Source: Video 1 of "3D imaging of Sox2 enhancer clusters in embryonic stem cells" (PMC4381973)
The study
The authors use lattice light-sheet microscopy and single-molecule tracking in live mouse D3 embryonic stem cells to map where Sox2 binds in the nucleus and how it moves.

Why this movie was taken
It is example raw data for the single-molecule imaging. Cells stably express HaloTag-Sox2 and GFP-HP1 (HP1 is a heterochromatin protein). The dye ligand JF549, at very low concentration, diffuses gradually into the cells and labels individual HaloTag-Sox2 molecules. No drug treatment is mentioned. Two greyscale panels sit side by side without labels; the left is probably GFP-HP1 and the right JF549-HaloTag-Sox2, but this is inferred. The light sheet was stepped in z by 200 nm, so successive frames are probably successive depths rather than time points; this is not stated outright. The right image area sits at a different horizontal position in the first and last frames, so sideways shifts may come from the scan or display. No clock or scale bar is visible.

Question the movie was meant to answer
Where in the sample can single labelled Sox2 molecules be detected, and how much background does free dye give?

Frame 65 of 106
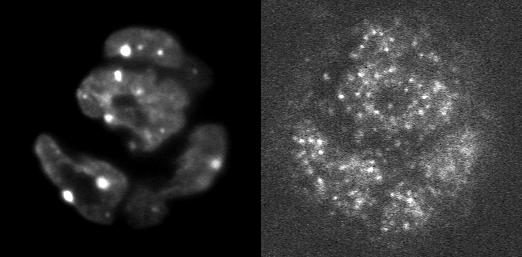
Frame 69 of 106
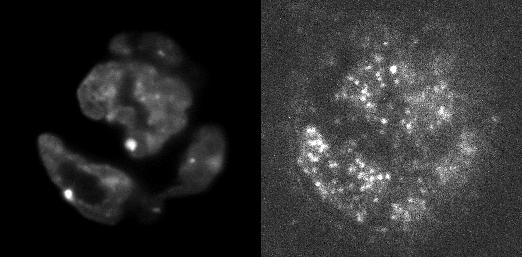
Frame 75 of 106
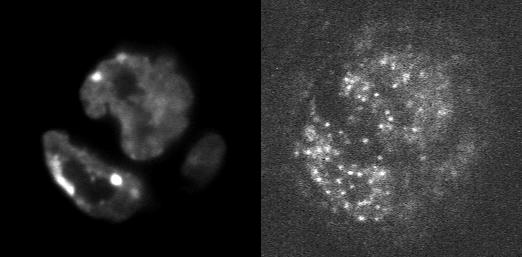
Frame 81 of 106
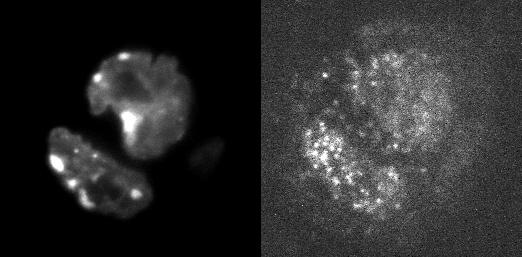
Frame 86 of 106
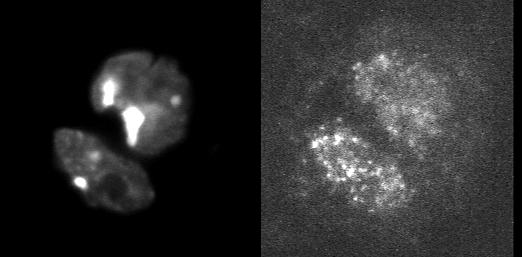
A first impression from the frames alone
One nucleus of four is multiply folded, with a lobe that looks partly partitioned. Seen: the other three nuclei are mostly smooth, apart from one cleft in the lower nucleus. The fourth starts as two lobes that join by frame 57. At frames 64-69 it has a small rounded lobe crossed by fine curved GFP-HP1 lines and dark seams. At 73-85 a notch nearly isolates that lobe, and from about 75 to 92 a separate narrow cleft cuts in from the outer edge. Neighbouring nuclei do not visibly fill the main indentation, so simple moulding by a neighbour is not obviously enough. Inference: envelope folding, incomplete rounding after mitosis, an attached micronucleus-like bleb, or the start of a change in cell state. Depth sectioning can exaggerate clefts, but they continue across many planes.

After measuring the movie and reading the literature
One stem-cell nucleus of four is deeply folded
In a 3D scan of four neighbouring mouse embryonic stem cell nuclei, one (1 of 4) is cut by several clefts that run through many depths and carries a small connected lobe, while being about the same size as its neighbours.

What cannot be tested comes first: there is no envelope stain, cytoplasm label, time series or state marker, so the cause of the shape is untested. The movie is one pass through four neighbouring embryonic stem cell nuclei, and its frames are depths. The right panel's border moves steadily by about 2.9 pixels per frame, as in a deskewed stack.

One nucleus of four, the central one, carries several sharp clefts. It begins as two profiles that merge by frames 53-57. A notch undercuts a small lobe at frames 70-82, where GFP-HP1 drops to about half or less of its surroundings. A second cleft enters from the outer edge from about frame 76; line profiles resolve it clearly only at frame 88 and deeper. The main indentation is 1.5-2.0 micrometres deep and no neighbouring nucleus enters it. Reslicing shows the clefts persist across planes. Per slice this nucleus has 1.00 narrow clefts against 0.10-0.31 in the others, and 2.15 clear concavities against 0.94-1.32. The excess in concavities and outline length survives three thresholds; the excess in narrow clefts fails at the strictest, where nucleus 2 has more.

Two parts of the first reading are overstated. Nucleus 2 also narrows to a thin bridge at frames 60-70, and whole-nucleus sphericity and solidity do not single out nucleus 4. The lobe is not shown to be partitioned: its seams are shallow and no stronger than dark lines in other nuclei, and in sampled frames 70-91 it stays joined at a high threshold, by a test that does detect splits at frames 97-100.

The best explanation is strong but ordinary variation of an interphase nucleus. All four volumes are alike, about 700-780 cubic micrometres on an inferred pixel size, and nucleoli and chromocentres look mature. This speaks against a micronucleus and makes a very recent mitosis less likely. Sox2 signal is lowest in this nucleus, and lower in the lobe than in its body, but labelling, depth and edge blur confound both. Moulding by unlabelled cytoplasm remains open.

Only Video 8 offers another comparable nucleus in 3D: one broad indentation, no narrow clefts in HP1. So multiple folding is 1 of 5 nuclei.

The passages read in the paper use the movie only to show single-molecule detection, and the five figures opened do not show this nucleus. Irregular nuclei are already reported as typical of undifferentiated mouse embryonic stem cells (PMC5237523), and wrinkling on stiff gels too (PMC12418392). What remains is one vivid example of a known kind.

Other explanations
1. Incomplete rounding or multi-lobed reassembly after mitosis (about 14%). For: lobes meeting at clefts. Against: volume not smaller than its neighbours, nucleoli and chromocentres look mature. No time series, so not excluded.
2. Moulding by neighbouring cells or the cell's own cytoplasm (centrosome, Golgi, actin), as the sole cause about 8%; also compatible with the best reading. Against: no nucleus enters the main indentation. For: cytoplasm is unlabelled, and small concavities on the upper side lie 0-0.5 um from nucleus 1 at sampled frames 64-72, so contact moulding there is possible.
3. Attached micronucleus or separate bleb (about 3%). Against: lobe joined in sampled frames 70-91; HP1 64-76 against 73-75 in the body. For: Sox2 in the lobe is lower than in the body (85-90 against 110, background between nuclei 72), though edge blur in a small lobe would do this.
4. Early differentiation or cell-state change (about 3%). Sox2 above background is lowest in nucleus 4: 49.6 against 52.7, 63.2, 67.5, but near nucleus 1 and confounded by labelling and depth. Published endoderm differentiation makes ES nuclei rounder.
5. Sectioning, display or saturation artefact (about 2%): reslices and continuity argue against it.

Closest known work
Nearest: PMC5237523 (opened, keyword passages): wild-type undifferentiated mouse ES nuclei are flattened, irregular ovoids, shape factor about 0.34, roughly doubling (rounder) on endoderm differentiation; inner-cell-mass nuclei are likewise irregular. Same: irregular mouse ES nuclei as the usual state, by confocal sectioning. Differs: fixed cells with lamin B1 stain, and the passages read describe no nucleus with several clefts and a lobe. Left as new: only one live GFP-HP1 example with several clefts beside large heterochromatin masses.
PMC12418392 (opened, keyword passages): mouse ES nuclear wrinkling at 72 h on stiff gels, tied to spreading and DNA damage. Same: folding in mouse ES nuclei. Differs: induced by substrate.
PMC12339402 (opened, keyword passages): lamin/LBR-null mouse ES cells; nothing on wild-type folding in the passages returned. PMC9243388 (abstract only): review separating nuclear folds from nucleoplasmic reticulum.

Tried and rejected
Whole-nucleus 3D sphericity and convexity: do not separate nucleus 4. Narrow-cleft count: does not survive the strictest threshold. Dark-ridge filter for the lobe seams: no stronger than other nuclei. Thresholding to isolate the lobe: no separate piece in sampled frames 70-91. Neighbour filling of the main indentation: none. Outer-cleft profiles at frames 76 and 80: no clear dip. Sox2 as a state marker: lowest in nucleus 4 but confounded. A first measurement script failed with a syntax error.

